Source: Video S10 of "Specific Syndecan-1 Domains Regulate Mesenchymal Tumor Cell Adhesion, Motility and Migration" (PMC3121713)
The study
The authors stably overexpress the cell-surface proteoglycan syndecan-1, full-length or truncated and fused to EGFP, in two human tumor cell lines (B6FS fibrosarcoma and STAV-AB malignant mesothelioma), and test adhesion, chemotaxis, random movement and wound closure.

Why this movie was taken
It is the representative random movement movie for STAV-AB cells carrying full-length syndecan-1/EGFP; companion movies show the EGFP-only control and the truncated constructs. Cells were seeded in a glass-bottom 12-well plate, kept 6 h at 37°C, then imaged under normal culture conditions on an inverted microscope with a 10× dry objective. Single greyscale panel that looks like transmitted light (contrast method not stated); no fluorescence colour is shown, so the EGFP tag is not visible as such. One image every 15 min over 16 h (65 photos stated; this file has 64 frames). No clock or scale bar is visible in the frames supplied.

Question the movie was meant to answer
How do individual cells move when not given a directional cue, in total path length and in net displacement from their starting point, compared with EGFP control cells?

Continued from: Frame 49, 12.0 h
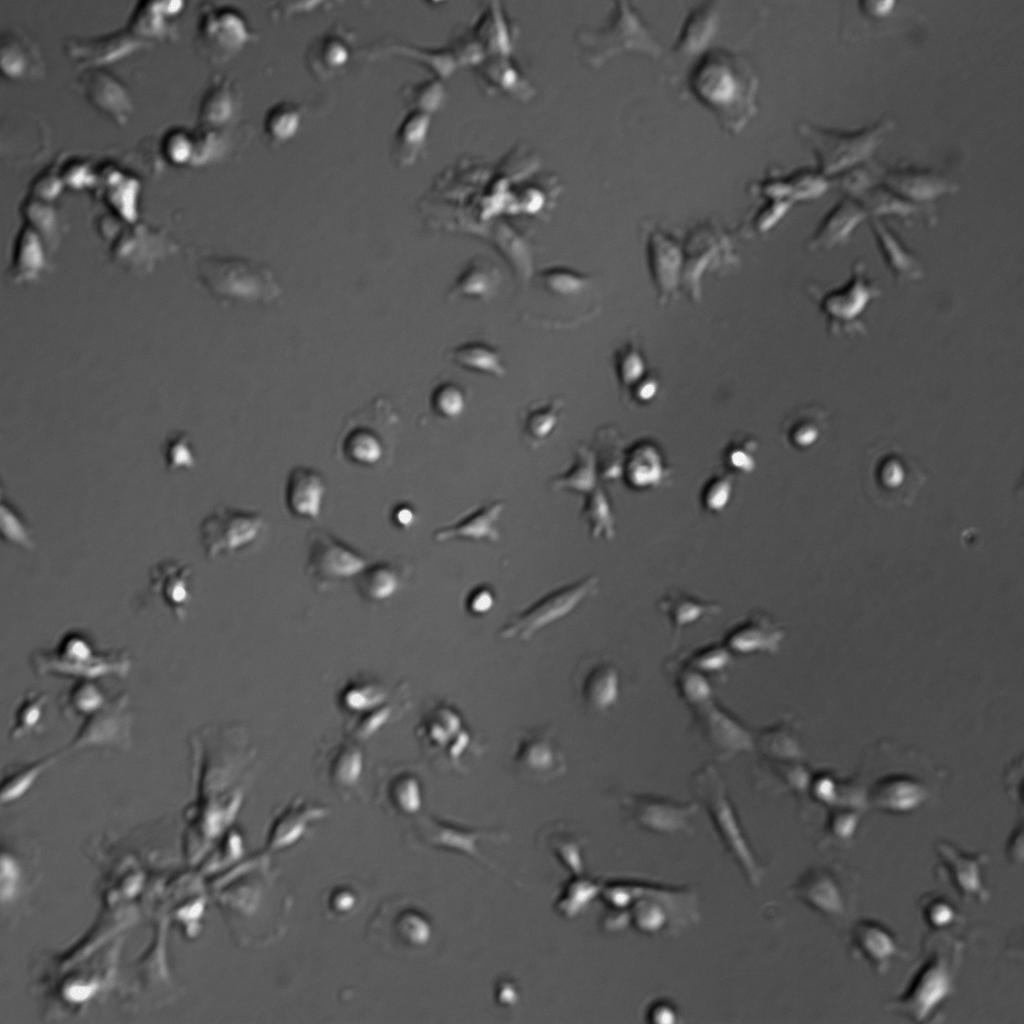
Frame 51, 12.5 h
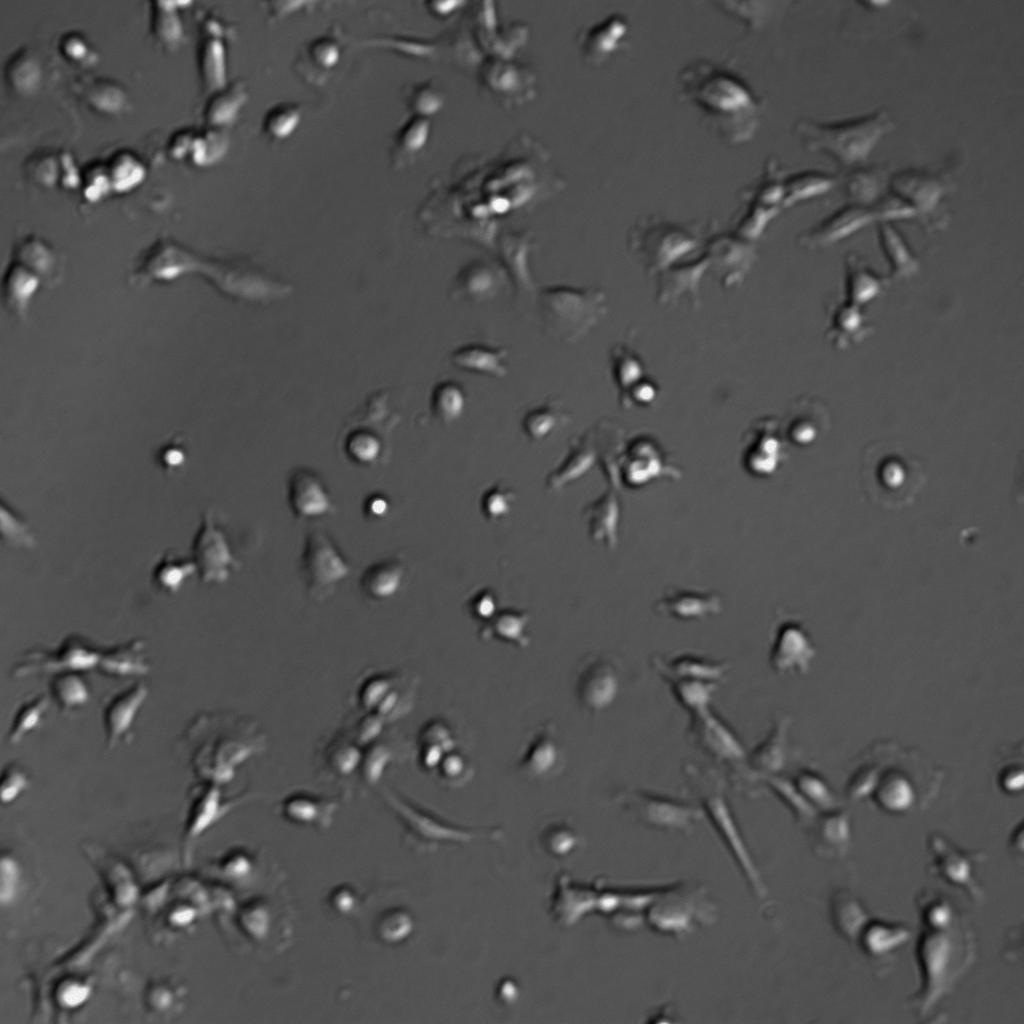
Tension in a multicellular arc is released, and its cells regroup around different partners. In the upper left, the flat cell at one end of the arc has almost reached a solitary elongated cell by 12.2 h. By 12.5 h it has left the arc and joined that neighbour, the opposite leg is a separate pair, and the refractile middle has compacted, probably because actomyosin tension overcame the cell–cell links.

Detachment also shortens cells elsewhere: the arm of the lower-left clump becomes a round, isolated cell by 12.2 h, and the central spindle collapses into a spiky body beside a round neighbour. The fan-shaped cell near the upper-central clump instead moves its body gradually into its lamella, so its polarity persists.

Below centre, the round cell joins the cluster ahead while the tailed cell stretches after it. The upper-right freed pair reconnects to its former group by 12.2 h. Just below that group, one bean-shaped refractile body resolves into two. Two bodies already touched there at 11.2 h, and the bean never rounded into a smooth sphere, so separating neighbours are likelier than a division.

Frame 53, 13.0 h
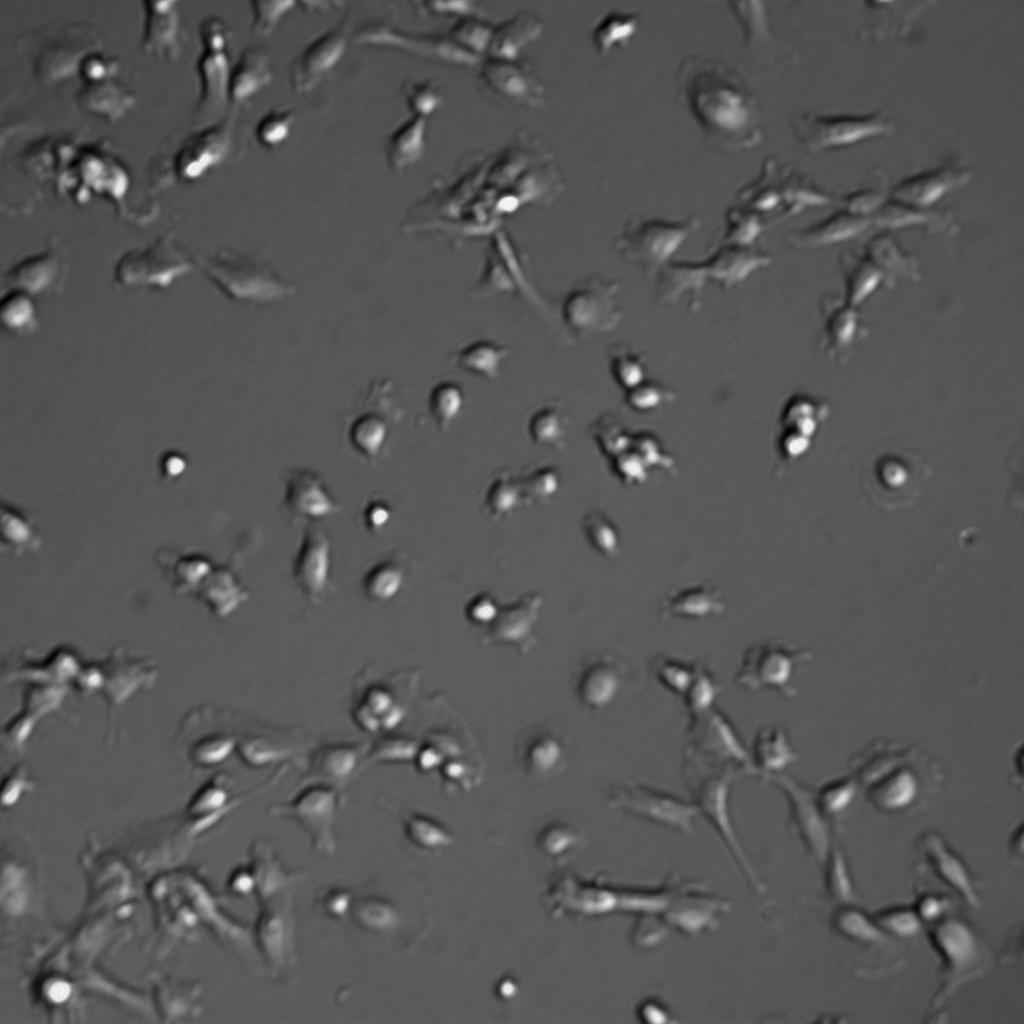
Contact is now winning in the lower half of the field, where neighbours link into long multicellular strands. Below centre, the group that the round cell joined extends toward the refractile trio by 12.8 h, and by 13.0 h elongated cells connect it with the lower-left group. In the lower right, the string reaches the group below it by 12.8 h. Cells under tension at both ends may move and stretch yet gain little net displacement.

The tailed cell below centre fails to follow: its front contact is lost by 12.8 h and its tail by 13.0 h, leaving a compact cell nearly in place. The central star-shaped group also gives way. One arm separates and shortens by 12.8 h, another cell has left to pair with a neighbour by 13.0 h, and the core compacts, so the renewed grip I suggested was brief.

The fan-shaped cell rounds its body while keeping a lamella on its free side; its advance is now small. A solitary cell on the right changes from one-sided to spiky all round, probably losing polarity.

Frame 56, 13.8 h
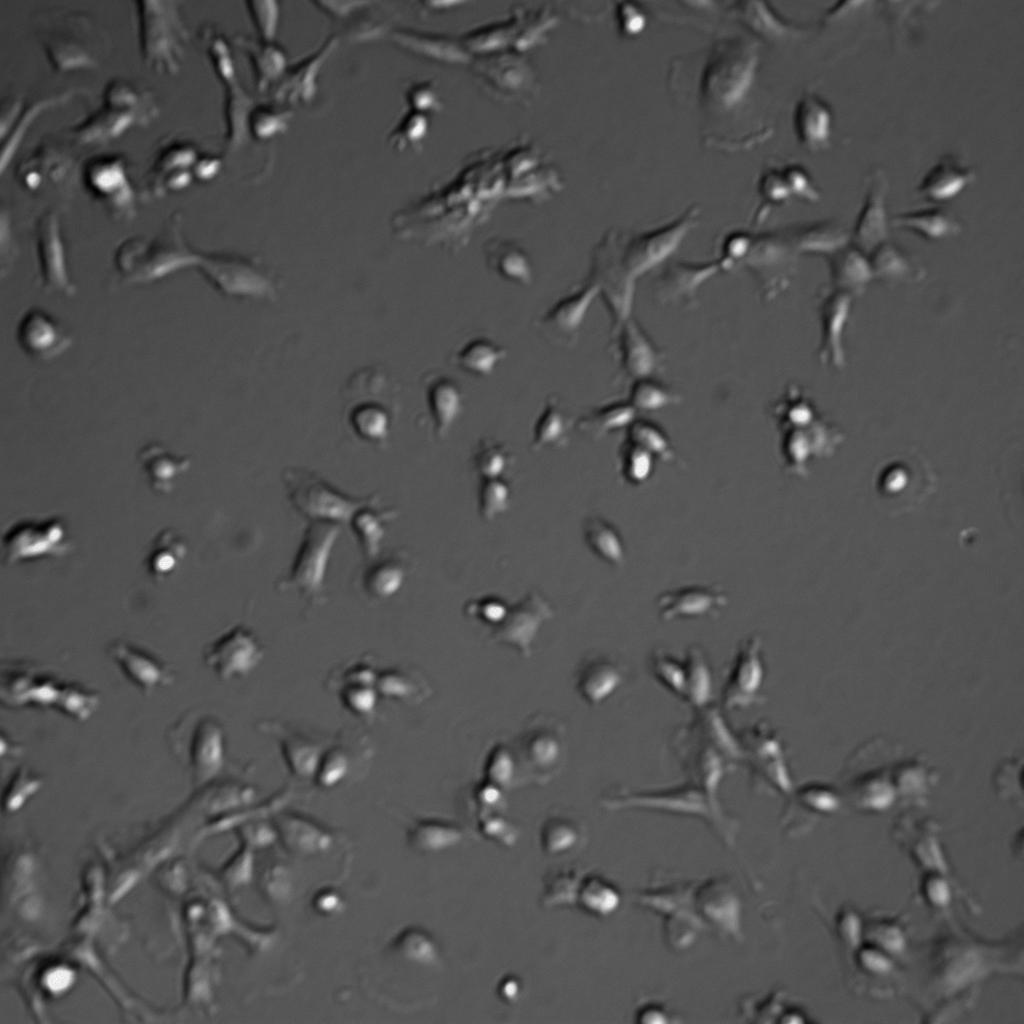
Contact is being redistributed: the long lower strands I described at 13.0 h did not hold, and their links give way by 13.2 h. Near the lower-left group, the refractile trio opens into a chain as the connecting cells shorten, then regroups by 13.8 h, while cells at its other end join a solitary neighbour. The lower-left group instead draws out into a thick multicellular cable, probably aligned by shared actomyosin tension. The lower-right string also snaps, and its halves gather separately.

Above, two cells leave the upper-central clump by 13.2 h. One follows the fan-shaped cell, and these probably contribute to a branched network linking the upper-right group to the refractile central group by 13.8 h. The fan cell's free travel thus ends in contact.

Two long-round cells left of centre become spiky by 13.5 h; one bridges a flat pair to a round neighbour, so even prolonged rounding can be reversible. Below them, a flat cell leaves its refractile partner and advances about a body length, trailing a thin thread; its broad front at 13.5 h is ruffled all round by 13.8 h, so its polarity is already blurring.

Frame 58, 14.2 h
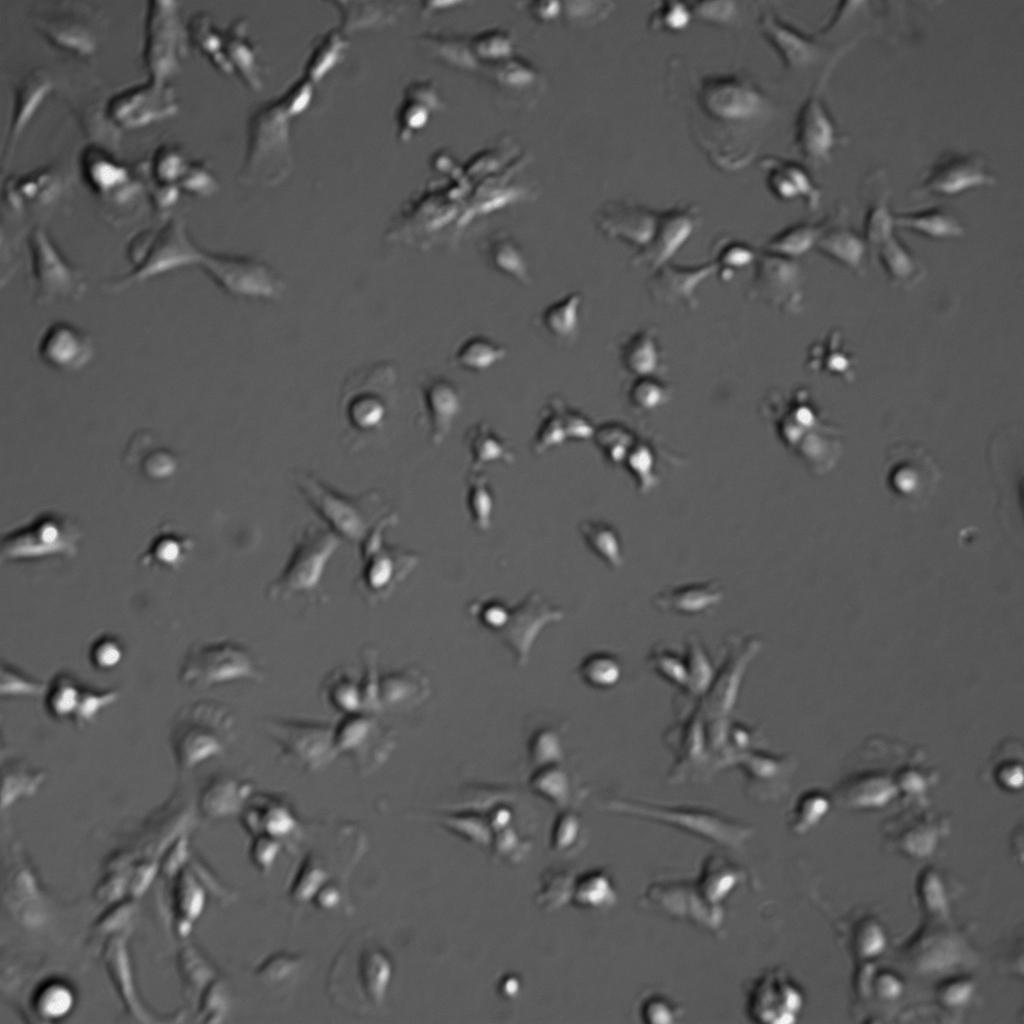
Tension is breaking up the network and the cable that formed by 13.8 h. In the network, the link to the refractile cells is lost by 14.0 h, leaving a rounded pair below. The upper cells still hold one member by a long, thin bridge, which is gone by 14.2 h, with that member compact and alone, consistent with recoil. An arm of the upper-right group likewise becomes an isolated spiky cell. The refractile cells meanwhile open into an arc and join a solitary neighbour.

The lower-left cable thins and part of it gathers into refractile cells, so its shared alignment was short-lived. The flat cell at its upper end opens a ruffled lamella away from the group, but barely advances, perhaps because its rear remains attached.

In the lower right, a spindle cell frees itself yet stays stretched, so its own adhesions probably hold both ends. Near the bottom, a solitary cell moves its body about one length into its broad lamella. One left-hand spindle cell rounds up by 14.2 h; de-adhesion and mitotic entry both remain possible.

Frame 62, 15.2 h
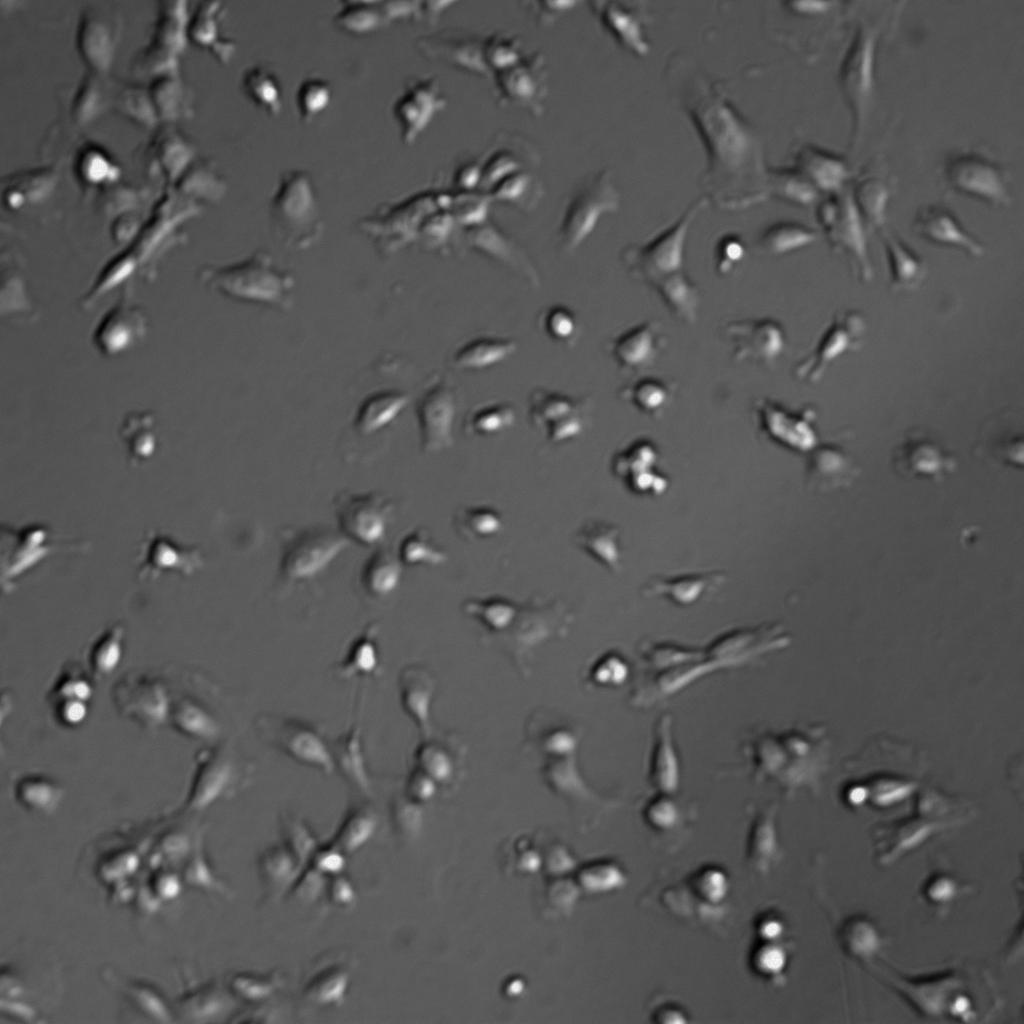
Contact links are stretching until they fail, and one cell divides. Just below and right of centre, a solitary flat cell that had drawn in by 14.2 h is a smooth refractile sphere at 14.5 and 14.8 h and two joined bodies at 15.0 h, the course expected of mitosis and cytokinesis. The left-hand spindle cell that also rounded by 14.2 h instead elongates again as one cell, so de-adhesion suits it better.

Near the centre, two cells draw out into a thin dumbbell by 15.0 h and are two compact bodies by 15.2 h. They were already separate at 14.2 h, so this is recoil, not division. The upper-left string breaks in the same frame, leaving its lower cell flat and a former member round. Left of the bottom centre, a four-cell group splits by 15.0 h, but a round cell stays tied to a spindle neighbour by a long thread.

The lower-left cable compacts into a cluster. The ruffled cell from its upper end has pulled free by 14.8 h; a solitary cell then reaches it and flattens beside it. The lower-right upright cluster splits into a drawn-out strand and a spiky group, and the stretched spindle cell nearby becomes compact by 15.0 h, probably as its end adhesions release. Two long-rounded cells with thin skirts, one elongating and one growing spikes, show again that rounding is reversible.

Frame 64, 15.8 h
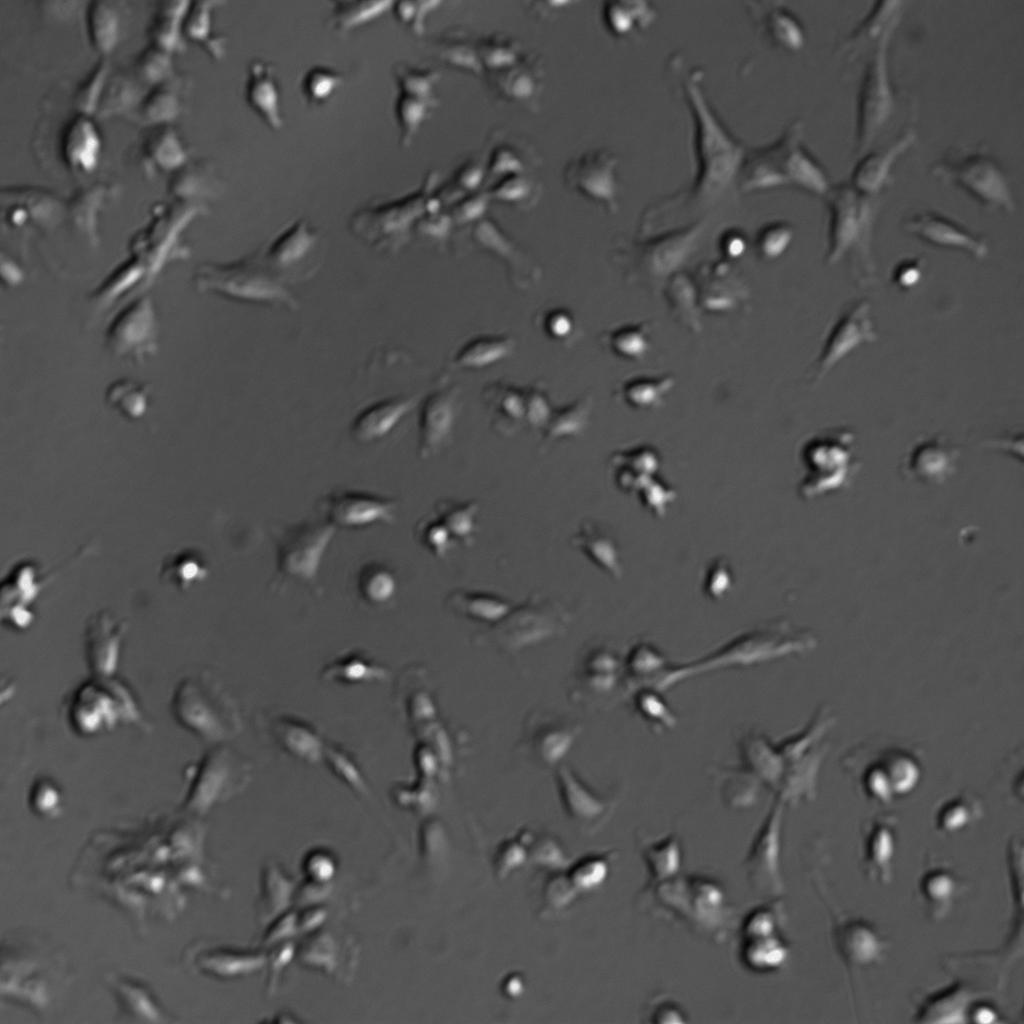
Cells are still exchanging contacts in the last half hour, with no sign of settling. In the lower left, the long thread is lost by 15.5 h: its round cell protrudes at both sides, while the spindle partner shortens and re-extends beside a neighbour, so recoil was followed by fresh adhesion. The piled cluster left from the cable flattens into an island with a broad shared lamella by 15.8 h, probably as substrate grip overcomes cohesion. Just above, a spiky cell leaves its partner and joins a refractile pair. Below and right of centre, the two daughters of the cell that divided by 15.0 h flatten side by side by 15.8 h, so spreading returns within about 45 min of division.

In the upper left, a flat cell moves about a body length to meet an elongated neighbour. In the upper right, the large flat cell narrows and joins the adjoining group, while one group member becomes an isolated ball.

Over 16 h, reversible polarity, rounding and contacts have repeatedly turned movement into little net displacement. Whether extra syndecan-1 contributes requires tracking against EGFP controls.

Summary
STAV-AB mesothelioma cells move by coupling actin-driven protrusion, adhesion, contraction and rear release, and here cell–cell contacts repeatedly interrupt that cycle. At 0 h, cells were mostly round, clumped or spread as discs without a front. Through 2.8 h they mainly reshaped themselves; a common stage drift, which ended by 4.2 h, accounts for the shift they shared. From 3.8 h some polarised and crawled, but fronts were often lost: one crawler reversed by 7.0 h and again by 9.0 h, and a former spindle cell balled up by 6.8 h and re-spread by 7.5 h. Rear release limited some cells: the large tailed cell on the left hardly travelled until its tail detached by 10.2 h. From about 10 h, many elongated cells joined in strings, networks and a cable, which stretched, snapped and regrouped (11.5, 13.2 and 14.2 h). A few cells also divided, most clearly one at 14.5–15.0 h. At 15.8 h contacts were still turning over. The forces are inferred from shape and recoil; actomyosin, integrins and syndecan-1 were not imaged.

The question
Partly, and only for how these cells move; the comparison with EGFP controls is not answered, because this movie holds no control and no population was tracked. Cells move intermittently and very unequally. Some advance about a body length or more (3.8, 9.0–9.2, 12.0 and 13.8 h), while one round cell left of centre stays almost in place from 5.8 to 15.8 h. Path and net displacement can differ greatly: the upper-left crawler, followed from 2.8 to 12.0 h with drift removed, covered several times its net displacement of about one cell length, even allowing for tracking jitter. Reversals (7.0 and 9.0 h), encounters that return cells near their starts (8.5–9.0 h) and recoil all work in this direction. Early drift, passive carriage (3.8 h), contact pulling and divisions would distort tracks, and identities in clumps are uncertain. Whether syndecan-1 raises or lowers movement cannot be judged here.

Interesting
First, rounding has two outcomes. Often one cell re-spreads (6.8–7.5, 11.2–11.8 h), which could be contractile de-adhesion; but one isolated cell became a sphere and then two spreading daughters (14.5–15.8 h), and three others probably divided (4.5–4.8, 6.5–6.8 and 10.2–11.0 h). Division is expected, since in other work STAV-AB cells treated with a non-targeting RNA doubled in about 22 h (PMC3483307). I am fairly sure of both outcomes, less of the cause of reversible rounding. Imaging actin, paxillin and a DNA marker, with and without a myosin inhibitor, would separate them.

Second, contacts seem to bear tension, and breaking them may free polarity: chains snap and members shorten (11.5, 14.2 h), and one freed cell opens a fan away from its former group (12.0 h). Tension is likely; the polarity effect rests on few cells. Laser cutting of links, cadherin blocking and sparser seeding would test both.

Third, nearly immobile round cells persist beside spread, moving ones. They could differ in syndecan-1 level, adhesion maturity, cell-cycle stage or viability. The difference is clear, its cause unknown. Tracking with EGFP intensity, a cell-cycle reporter and a viability dye, in both lines, would distinguish these.

